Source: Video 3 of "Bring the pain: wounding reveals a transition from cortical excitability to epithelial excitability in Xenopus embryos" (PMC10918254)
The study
The authors use a pulsed laser to wound single cells in living Xenopus laevis embryos of different ages and film the cell cortex by confocal microscopy. Unwounded early embryos normally show moving patches of cortical F-actin, which are waves of actin assembly and disassembly.

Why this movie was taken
It belongs to the experiments on embryos of about 32 to 512 cells, in which the distance between the wound and a cell-cell junction is varied. Two wounds are made one after the other in the animal hemisphere: the first further from the junction, the second closer to it. There is one greyscale panel showing F-actin; the paper's F-actin probe is UtrCH fused to eGFP or mCherry, injected as mRNA, and which one was used here is not stated. The paper calls the bright line a cell-cell junction. Movie width is 250 µm; 84 frames; the frame interval is not stated and no clock is visible in the first and last frames.

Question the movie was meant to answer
How do cortical F-actin and the nearby junction behave after each wound, and does distance from the junction matter?

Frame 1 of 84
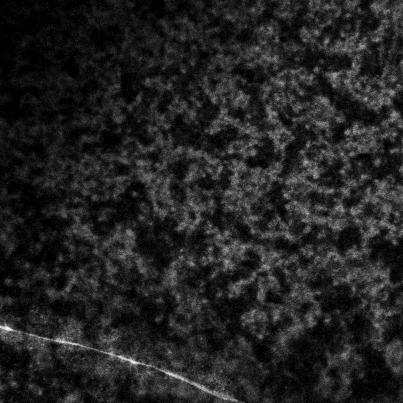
The apical cortex of one large blastomere fills most of this view, a thin F-actin and myosin layer under the plasma membrane, and it meets a neighbouring cell along a single junction. UtrCH binds filamentous actin, so its signal reports where filaments are dense. In early *Xenopus* embryos the cortex is known to be excitable: Rho activity promotes actin assembly, and F-actin then feeds back to shut Rho down, so patches of polymer form, travel and disappear. Wounding a cell like this normally lets in calcium, which triggers membrane patching and local Rho and Cdc42 activation, and a ring of actomyosin assembles and closes around the hole. The two wounds will test how far that response reaches, and whether a junction close by is drawn into it.

The cortex appears intact and at rest for now, with no hole and no actin ring. F-actin forms an irregular mesh of patches separated by sparse gaps, as expected of actin waves, although one frame cannot show them moving. The junction holds a continuous, dense actin line with a smooth, gentle curve, so nothing is pulling on it locally. The fainter cortex far from the junction probably curves out of the focal plane rather than having less actin.

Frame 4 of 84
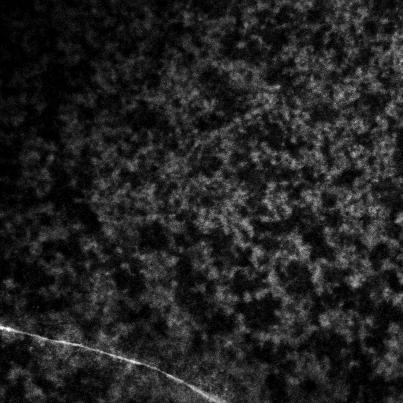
The blastomere is still unwounded, and its cortex is turning over as an excitable actin network should. Between consecutive frames many F-actin patches keep a recognisable position but change shape, and by now much of the mesh has been redrawn: gaps have filled while patches elsewhere have thinned. Overall UtrCH signal stays similar and the patches do not stream together in one direction, which supports local assembly and disassembly over bulk flow of the cortex. This strengthens the earlier reading of actin waves, probably paced by Rho activation and F-actin feedback, though neither regulator is visible here.

A faint, straight row of actin now crosses the cortex far from the junction; it may be a chance alignment of patches or a wave edge, and there is no hole beside it to suggest a wound. The junction keeps its continuous actin line. One end has shifted gradually by a few micrometres without kinking, so this is probably slow cell-shape change or embryo drift, and marks the baseline for judging later wound-driven pulling.

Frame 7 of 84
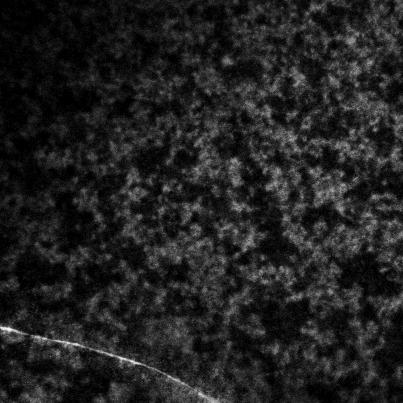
The blastomere is still unwounded, and its cortex keeps rebuilding its F-actin in place. The straight row of actin noted far from the junction fades within a frame or two and leaves no hole or ring, so it was a passing feature of the actin pattern, not the start of a wound response. Elsewhere, a few dense patches can be followed across the interval while they change outline. One group broadens and merges into a larger patch, and an actin-poor gap nearby opens wider. Assembly and disassembly are therefore locally out of step, as expected if each patch of cortex runs its own excitation and recovery cycle, loosely coupled to its neighbours.

The junction keeps its dense, smooth actin line, and its far end shifts only slightly, continuing the slow earlier drift. No cortical flow converges on any point, so these frames extend the pre-wound baseline.

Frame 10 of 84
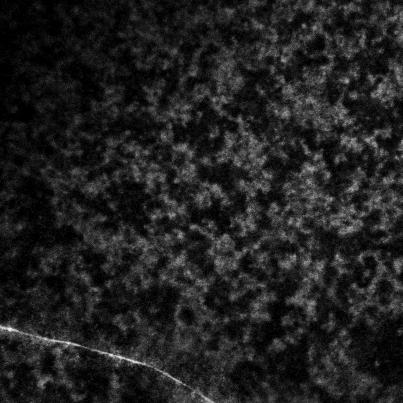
The blastomere is still unwounded, and single actin patches can now be followed through part of their cycle. In the cortex far from the junction, one patch condenses by the next frame, holds its place for another, then breaks into smaller pieces. Beside it, a region that began actin-poor fills in and broadens as the first patch declines. A dense patch therefore lasts only a few frames, and neighbouring cortex takes its turn slightly later. That fits excitation followed by F-actin-dependent inhibition, with activity probably spreading to recovered cortex, though two adjacent patches cannot prove a travelling wave.

Small actin-poor gaps with faint rims also appear, including a round one near the junction. Similar outlines occur elsewhere in the mesh, and no cortex is drawn toward this one, so it is probably a chance gap between patches; a wound would have to persist and build a brighter rim. The junction remains continuous and smoothly curved, showing no local pull.

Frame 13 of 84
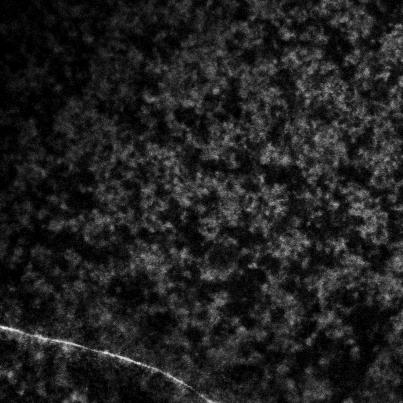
The blastomere is still unwounded, and its cortex keeps passing through local rounds of actin assembly and loss. In the cortex far from the junction, a broad F-actin patch thins over these frames until only scattered fragments remain. Just beyond it, an actin-poor area fills in over the same period. This near exchange of dense and sparse cortex fits a refractory phase, in which accumulated F-actin probably suppresses Rho until the filaments disassemble. Actin-poor gaps would then be cortex between rounds rather than damaged cortex.

The round gap near the junction loses its outline by the end of the interval, supporting the view that it was a chance gap. Another roundish sparse area now lies in mid-cortex where F-actin was dense before. It has no strong continuous rim and draws in no surrounding cortex, so it is probably a spent patch. The junction keeps its continuous, smooth actin line and scarcely moves, so there is still no sign of a local pull on it.

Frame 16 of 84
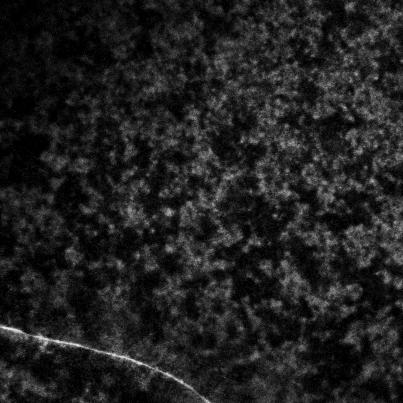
The blastomere still shows no clear wound, and its cortex has carried one actin-poor area through to refilling. The roundish sparse area in mid-cortex noted earlier stays dark for another frame, then F-actin patches reassemble across it. This supports reading it as cortex recovering between rounds of assembly, since damaged cortex would be expected to build a persistent, strengthening rim.

Close by, further from the junction, dense F-actin breaks up over the same frames and leaves a larger sparse area, partly edged by a thin actin arc in the latest frame. The arc is incomplete, no brighter than ordinary patches, and surrounding patches are not drawn inward. It is probably the edge of a spent patch or a short wavefront, although a very early wound cannot be excluded from a single frame; a wound's rim should close into a ring and brighten.

The junction keeps its continuous, smooth actin line with almost no displacement, so no local pull has reached it.

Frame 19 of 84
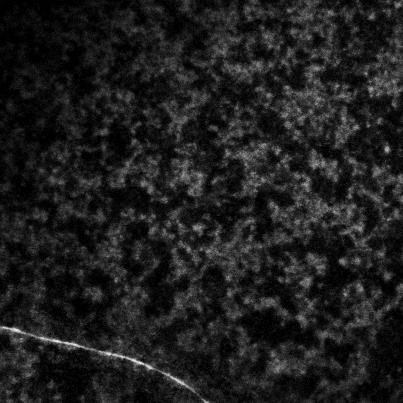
The blastomere is still unwounded, and the doubtful arc-edged area from the last note behaves like spent cortex. It stays sparse for another frame, then F-actin patches encroach on it and its outline breaks up, without the rim closing into a ring or brightening. That makes an early wound there unlikely.

Further from the junction, the cortex again swaps dense for sparse areas. One actin-poor gap fills over two frames with a broad patch, and a dark band beyond it fills too, while a dense patch nearby thins to a strand and leaves a gap. Over all the frames so far this exchange is rhythmic: a spot that is dense tends to be sparse about four frames later and dense again after about eight. Such a cycle fits renewed actin assembly where inhibition has probably decayed, and loss where F-actin has recently accumulated.

The patches blink in place, with no net flow of the cortex. A larger sparse area opens nearer the junction and lasts three frames, but its edge is irregular and incomplete. The junction remains smooth and shows no local pull.

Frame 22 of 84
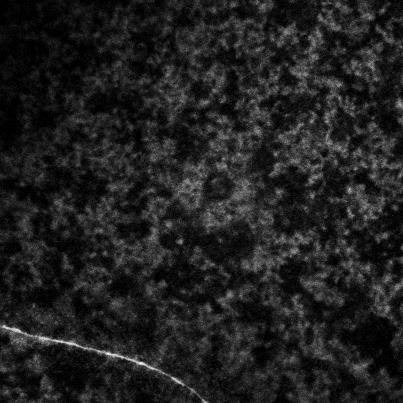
The cortex may now be starting its first wound response, although one frame cannot establish this. Through the first two frames the mid-cortex keeps exchanging dense and sparse patches as before. In the latest frame a roundish actin-poor area, roughly 15-20 µm across with faint signal inside, appears there, partly enclosed by a broad horseshoe of finely textured F-actin. Beyond it, on the side toward the junction, lies a curved sparse zone where moderate actin had been one frame earlier.

Such a nested pattern would fit a fresh hole with local Rho- and Cdc42-driven assembly around it, in cortex well away from the junction. However, the surrounding actin is no brighter than ordinary patches and is not visibly drawn inward, so a chance arrangement of actin waves remains possible. A wound should persist and develop a tighter, brighter ring.

Closer to the junction, the larger sparse area noted earlier largely refills, again behaving as spent cortex. The junction stays smooth and still, so no pull has reached it.

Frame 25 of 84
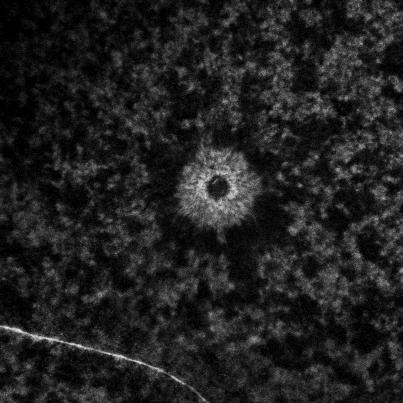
The blastomere has been wounded, and its cortex is now building a closing actin apparatus around the hole and starting to flow toward it. The horseshoe doubted in the last note was the first sign of it: the sparse area persists, F-actin encircles it completely, and the hole narrows from about 18 to 14 µm. UtrCH signal rises over each frame and becomes strongest at the wound edge, where calcium-triggered Rho and Cdc42 probably drive filament assembly and myosin contraction.

The dense zone's outer edge sharpens at about 50 µm across and hardly expands, while radial streaks develop within it. Outside it, patches on every side move inward, speeding up to 2-3 µm per frame at 25-40 µm from the wound and about 1 µm per frame at 60-90 µm, where before wounding they only blinked in place. The cortex is therefore under a pull that reaches far beyond the ring. An F-actin-poor belt becomes nearly continuous around the zone, widest on the side toward the junction. The flow must help to drain it, though local suppression of actin waves may contribute.

The junction, nearly 120 µm away, stays smooth and shifts by no more than about 1 µm, so no clear pull reaches it yet.

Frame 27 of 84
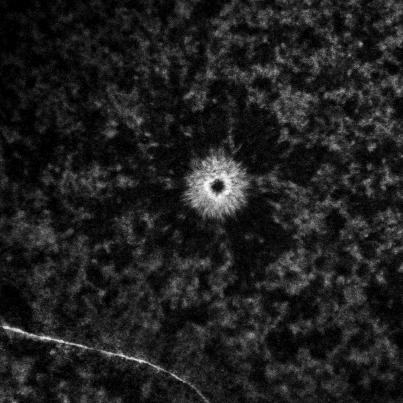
The cortex is now contracting as a whole around the wound, and its inward flow peaks. The hole narrows from about 14 to 7-8 µm, and the outer edge of the dense F-actin zone retreats from about 50 to just under 40 µm across, in similar steps each frame. UtrCH signal rises as the zone shrinks, most strongly in a compact ring at the hole, and radial streaks sharpen. Total UtrCH signal within 20 µm of the wound centre grows by about half, so filaments are delivered by flow or added by assembly, not merely packed closer.

At 25-40 µm from the wound, patches travel inward at about 3 µm per frame on all sides, and slower movement extends past 60 µm. This fits myosin-driven contraction dragging a connected cortex. The F-actin-poor belt widens as its patches are carried in, but patches there also stop relighting in their usual rhythm, so suppressed actin assembly probably contributes. A few thin strands cross the belt and point toward the wound, as expected of filaments drawn out along the flow.

Distant cortex keeps turning over. The junction shifts only about 1 µm toward the wound and does not bend.

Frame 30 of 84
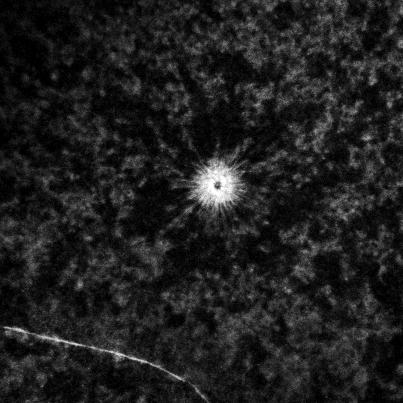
The contracting array has almost shut the wound, and the flow it drives through the surrounding cortex is slowing. The hole narrows from about 9 to 4 µm and the compact F-actin zone from about 40 to 30 µm across, while its centre brightens until the separate rim merges into a nearly uniform dense disc. Total UtrCH signal within 20 µm of the centre no longer rises and falls slightly, so filaments are now mostly being packed inward, with some lost from the retreating margin.

Around the disc, the short streaks lengthen into radial spikes, and strands across the F-actin-poor belt become more numerous, the longest reaching roughly 40 µm from the wound centre. Patches 25-40 µm out still move inward on all sides, but their speed drops from about 2 to 1 µm per frame, and one patch at the belt's outer edge is drawn into a wound-pointing strand. The strands are therefore probably cortex stretched by flow, though new filaments could assemble along the same lines. The belt remains sparse but patchy, so drainage and suppressed assembly may both contribute.

Farther out, actin patches still turn over. The junction, nearly 120 µm away, has moved at most 1-2 µm toward the wound and shows no bend.

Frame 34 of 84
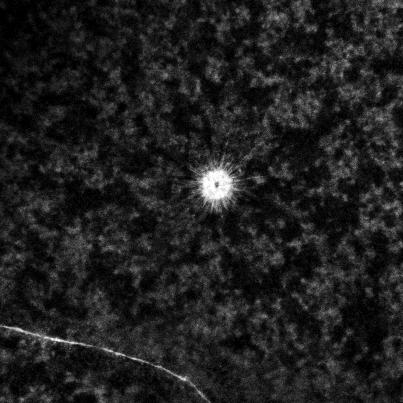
The wound is nearing closure, and both its contraction and the flow around it are slowing. The hole narrows only from about 4 to 3 µm, while the dense F-actin disc shrinks from about 27 to 21 µm across, less per frame than before. The contractile array is probably running out of hole to close and meeting resistance from its own packed filaments. Total UtrCH signal within 20 µm of the centre falls by about a fifth, mainly at the shrinking margin, so filaments are being lost there; the disc's centre is partly saturated, so assembly in it cannot be judged.

Around it, the F-actin-poor belt breaks up as fine, moderate actin and ordinary patches return close to the disc. The long strand on the junction side fades, leaving mostly shorter, thinner spikes. Cortex around the disc now moves inward at only about 0.6 µm per frame, so the pull persists weakly, while the returning patches suggest that suppression of actin waves is lifting.

Farther out, patches still form and fade. The junction has crept about 2 µm toward the wound as a whole line, hardly more than its earlier drift, and remains smooth without a local bend.

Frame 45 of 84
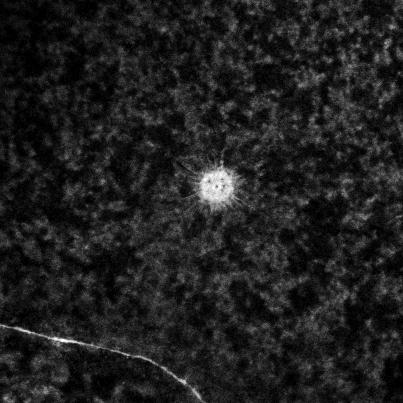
The wound has essentially closed, and its contractile array passes from pulling to holding. The dense F-actin disc stops shrinking, staying at about 21-23 µm across. Its centre dims out of saturation while its margin softens, and total UtrCH signal around it hardly changes, so assembly and loss look nearly balanced, with filaments beginning to spread outward. Calcium-triggered Rho and Cdc42 activity has probably decayed as the membrane sealed. The single 3 µm hole shrinks to a tiny spot among several similar F-actin-poor spots in the disc. These could be small gaps in a loosening meshwork, or vesicles or membrane folds trapped during closure.

Tension around the disc eases too. Nearby cortex keeps moving inward at about 0.5 µm per frame through most of the interval, then stops. A few long spikes persist and shift at first, then fade, leaving mostly short, thin ones. Patches turn over close to the disc and the F-actin-poor belt is no longer distinct, so suppression of the surrounding actin waves was temporary.

One end of the junction slides about 4 µm sideways, and the middle of the line creeps another 1-2 µm toward the wound. It stays smoothly curved, so any pull from this distance is weak and cannot be told from slow shape change. No second wound is visible yet.

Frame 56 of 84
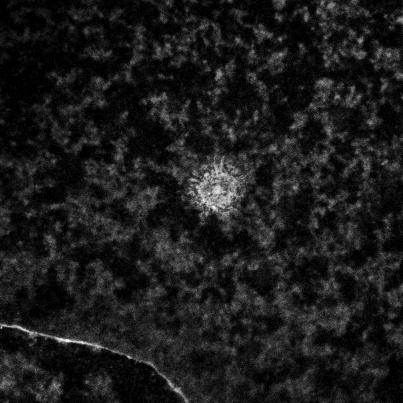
The healed patch is now loosening from inside outward as the contractile array relaxes. Small F-actin-poor spots multiply and join, leaving for a time a bright rim around a brighter central spot where the hole closed. The rim then breaks up, and by the end the disc is a granular meshwork with a frayed, radially streaked edge. Its compact 21-23 µm body spreads into a weaker zone roughly 30-35 µm across. The centre loses about a quarter of its UtrCH signal, but the total over the wider patch is almost unchanged, so filaments are mainly redistributed outward. For a few frames the cortex beside the patch also moves outward at about 0.5 µm per frame, which fits packed cortex relaxing as myosin tension falls; filament turnover could help reshape it.

The long spikes are gone, and nearby cortex has resumed cycles of patch growth and loss. Across the cell its patches look coarser and more sharply separated because the gaps between them lose signal while the brightest patches hardly dim. Actin waves may be changing with the cell cycle, though a focus change could add to this.

One junction end slides about 9 µm toward the neighbouring cell, away from the wound, so this is drift or cell-shape change, not wound-driven pulling. No second wound is visible.

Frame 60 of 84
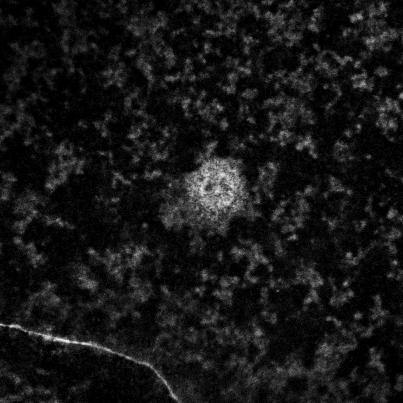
The healed patch is remodelling from radially strained cortex into a more even F-actin mesh. Its edge streaks shorten and vanish within about two frames, so the inward tension that probably aligned them seems largely released. The granular disc fills in and reaches about 35-40 µm across, and the bright closure spot gives way to small F-actin-poor gaps. Overall UtrCH signal there does not fall, so filament turnover looks close to balance.

A fainter F-actin skirt then spreads from the disc over three frames, mainly on its junction-facing side, reaching 15-20 µm beyond the edge. Because it is lopsided and the disc does not thin to match, new assembly, probably renewed excitability, explains it better than passive outward relaxation alone.

Surrounding patches keep turning over and become still more separated. One junction end slides another 5-6 µm toward the neighbouring cell, continuing its drift, and no second wound is visible.

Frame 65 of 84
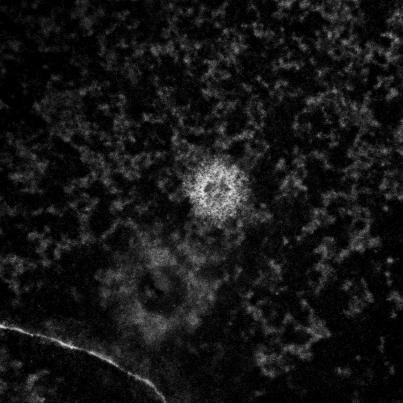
The blastomere has now been wounded a second time, about 47 µm from the junction compared with nearly 120 µm for the first wound, and its cortex is starting a new repair response. Patches there fade first, then a faint disc appears, and over the next two frames a broad F-actin zone assembles around an actin-poor area about 25-30 µm across. The zone spans about 60-70 µm and is larger and more diffuse than the first one, perhaps because this damage is greater. It brightens where actin was sparse with little inward movement of surrounding patches, which favours local assembly, probably driven by Rho and Cdc42, before strong contraction. Faint signal inside the hole may be a membrane patch or early actin.

The junction backs away from the wound before any pull appears. Its nearest stretch shifts 8-10 µm toward the neighbouring cell, at 2-3 µm per frame, far faster than its earlier drift, and ends about 53 µm from the wound. Local loss of cortical tension, letting the boundary recoil, would explain this, but the drift was already speeding up as the wound appeared, so a cell-shape change may share in it. Cortex between wound and junction loses its patches, resembling the first wound's sparse belt.

The first wound's disc persists, but its lopsided skirt fades within about three frames, fitting a transient wave of assembly.

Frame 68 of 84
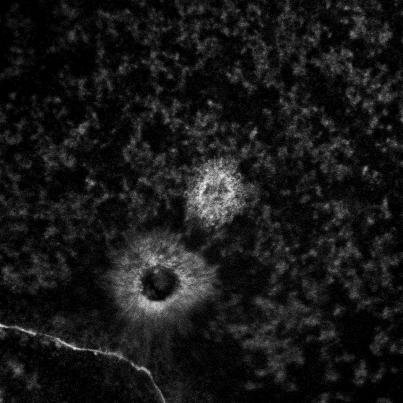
The second wound's cortex has begun contracting, and its pull now reaches the junction. The hole narrows from about 29 to 22 µm while the surrounding F-actin zone condenses from about 70 to 60 µm across. Its signal rises most at the hole's edge, and radial streaks sharpen over successive frames. Patches all round now flow inward, at 2-4 µm per frame 25-40 µm from the wound, fitting continued assembly plus myosin-driven contraction.

Faint strands extend from this zone toward the junction. There, the boundary reverses its retreat: the smooth curve becomes a shoulder that moves about 6 µm toward the wound in two frames, while the visible ends hardly move. So far this mostly restores the position it held before wounding, and elastic return could contribute. Yet the local, wound-directed bend, timed with the inflow, supports tension transmitted through the intervening cortex, something the distant first wound did not visibly do. Greater proximity probably helps, but this wound's array is also larger.

The F-actin-poor belt becomes clearer, and the first wound's healed disc dims slightly and lengthens toward the new wound. It lies in the inward-flowing cortex, so it is probably being stretched, although uneven actin turnover could also reshape it.

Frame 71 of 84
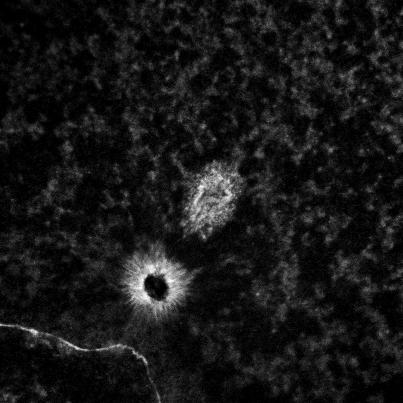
The second wound's array is contracting strongly and deforming the cortex on two sides. The hole narrows from about 22 to 15 µm, while the dense F-actin zone shrinks from about 60 to 40 µm. UtrCH signal rises most at the rim as radial streaks sharpen. Cortex 25-40 µm away flows in at up to nearly 4 µm per frame, slowing to about 2-3 by the end, so myosin-driven inflow, with probable continued assembly, packs the array.

The junction's shoulder advances another 7-8 µm toward the wound, now beyond its position before wounding, and becomes a hump beside a shallow dip while the flank further from the wound hardly moves. Such a local bulge supports pull through the intervening cortex, even though the faint strands there are fading.

The first wound's healed disc is drawn toward the new wound: it moves 4-5 µm closer, lengthens from about 43 to 49 µm along that line and narrows from about 37 to 30 µm across; its inner rim elongates too. Movement together with stretching favours mechanical coupling over uneven turnover, so the healed patch is attached to the surrounding cortex. The F-actin-poor belt widens as nearby patches are carried in or fade, probably combining drainage with suppressed assembly.

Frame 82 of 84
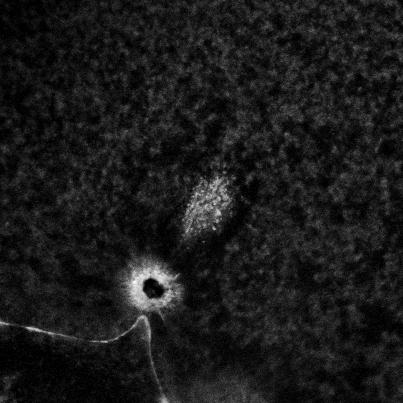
The second wound stops closing while its surroundings keep being drawn in, so contraction near a boundary seems to move the boundary instead of finishing the hole. The hole narrows to about 13 µm within the first few frames, then hardly changes, and the dense F-actin zone stalls at about 34-37 µm across; the first wound closed almost steadily. Yet cortex 25-60 µm away still flows in at about 1 µm per frame, and the junction hump advances about 18 µm and sharpens into a taut peak 2-4 µm from the zone. The array's total UtrCH signal falls by about a third, so filament loss may weaken it. Junction resistance or the larger wound could also explain the stall.

The first wound's disc extends a brief tail toward the new wound, then shortens and turns granular, losing filaments while being carried about 5 µm closer.

In the last few frames a broad, diffuse F-actin zone brightens about fourfold in the wounded cell beside the junction's far limb. That limb and cortex beyond the zone begin to move toward it, so it is probably contractile, perhaps an early cleavage furrow. At the same time distant patches merge into a finer, more even mesh as the gaps fill and mean signal rises, perhaps through a cell-cycle change in excitability, although focus could contribute.

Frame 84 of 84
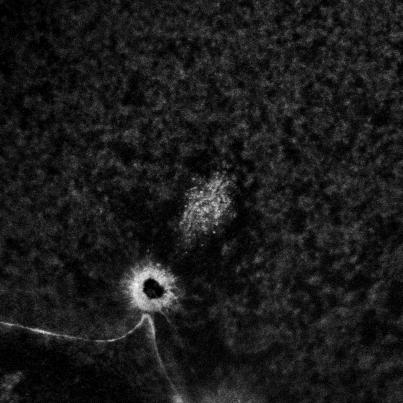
The second wound is still stalled as the movie ends, although cortex around it keeps moving in. The hole stays near 13 µm while the diffuse outer part of the F-actin zone trims slightly, leaving sharper spikes. Because the array's UtrCH signal also falls, filament loss at the margin explains the trimming at least as well as further contraction.

The junction's peak stays 2-3 µm from the zone, so the pull is held, now probably close to balanced. Its far limb swings another 8-9 µm into the wounded cell, reversing the earlier drift. It moves toward the diffuse F-actin zone there, and cortex on the zone's other side flows toward it too, at about 2 µm per frame. A second contractile site, perhaps an early cleavage furrow, therefore accounts for the swing better than the wound does, though a curved edge coming into focus could add to the brightness.

The first wound's disc dims and frays further. Overall, only the nearer wound visibly deforms the junction and fails to close in view. Distance probably matters, but the second wound was also larger, and made later in a previously wounded cell whose cortex was changing.

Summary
The blastomere's cortex is a contractile F-actin layer that remodels itself continuously. Before wounding (frames 1-19), UtrCH patches blink in place with a cycle of about eight frames and no net flow, consistent with Rho-driven assembly followed by actin-dependent inhibition, though neither was imaged. The first wound, nearly 120 µm from the junction, becomes recognisable at frames 22-25. F-actin encircles it, an actin-poor belt forms outside, and surrounding cortex flows in from all sides, fastest at about 3 µm per frame (frames 24-27). The hole narrows from about 18 µm to 3 µm by frame 34 and has essentially closed by frame 45, when the inflow stops. The array then relaxes outward into a granular patch, while waves resume nearby (frames 45-60).

The second wound, about 47 µm from the junction, appears by frames 62-65 with a larger, more diffuse array. The junction first backs away by 8-10 µm (frames 60-65), then bends toward the wound (frames 67-71) and sharpens into a peak (frame 82). The hole stalls near 13 µm and is still open at frame 84, although inflow continues. The frame interval is unknown, so real rates cannot be given.

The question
The movie answers this partly. Both wounds build a contracting F-actin array with a sparse belt and inward cortical flow around it. During the distant wound's closure the junction creeps only 2-4 µm and never bends (frames 25-45). The nearer wound draws it into a hump, then a peak 2-3 µm from its array, and stays open (frames 67-84). The local, wound-directed bend, timed with the inflow, is strong evidence that this wound deforms the boundary. That distance is the reason is likely but unproven: there is one wound at each distance, and the second was larger, made later and in a previously wounded cell. Whether junction resistance causes the stall, or the hole closes later, remains unknown.

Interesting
1. The healed patch moves toward the second wound, lengthening and narrowing (frames 68-71), and is about 10 µm closer by frame 84. It is probably attached to the surrounding, inward-flowing cortex. I am confident of the movement, less so of how much reshaping is turnover. Tracking photobleached marks, or cutting the cortex between the two sites, would separate these.

2. Patches around both wounds are carried inward as the actin-poor belt forms. Around the first, they also stop relighting in their usual rhythm, then recover by frames 34-45. Flow clearly drains the belt; suppressed assembly probably adds to it. Imaging active Rho with F-actin, with and without myosin inhibition, would help.

3. Late in the movie a diffuse F-actin zone appears beside the junction's far limb, and that limb and nearby cortex move toward it (frames 78-84). Meanwhile distant patches, coarse and separated at frames 56-62, merge into a finer, more even mesh. Both could mark a cell-cycle step, perhaps cleavage; Rho-driven excitability in this system is tied to cytokinesis (PMC9206115), and another movie of the set shows patches coarsening before its wound. Confidence is low because focus may contribute. Z-stacks with a cell-cycle marker, in wounded and unwounded cells, would test this.

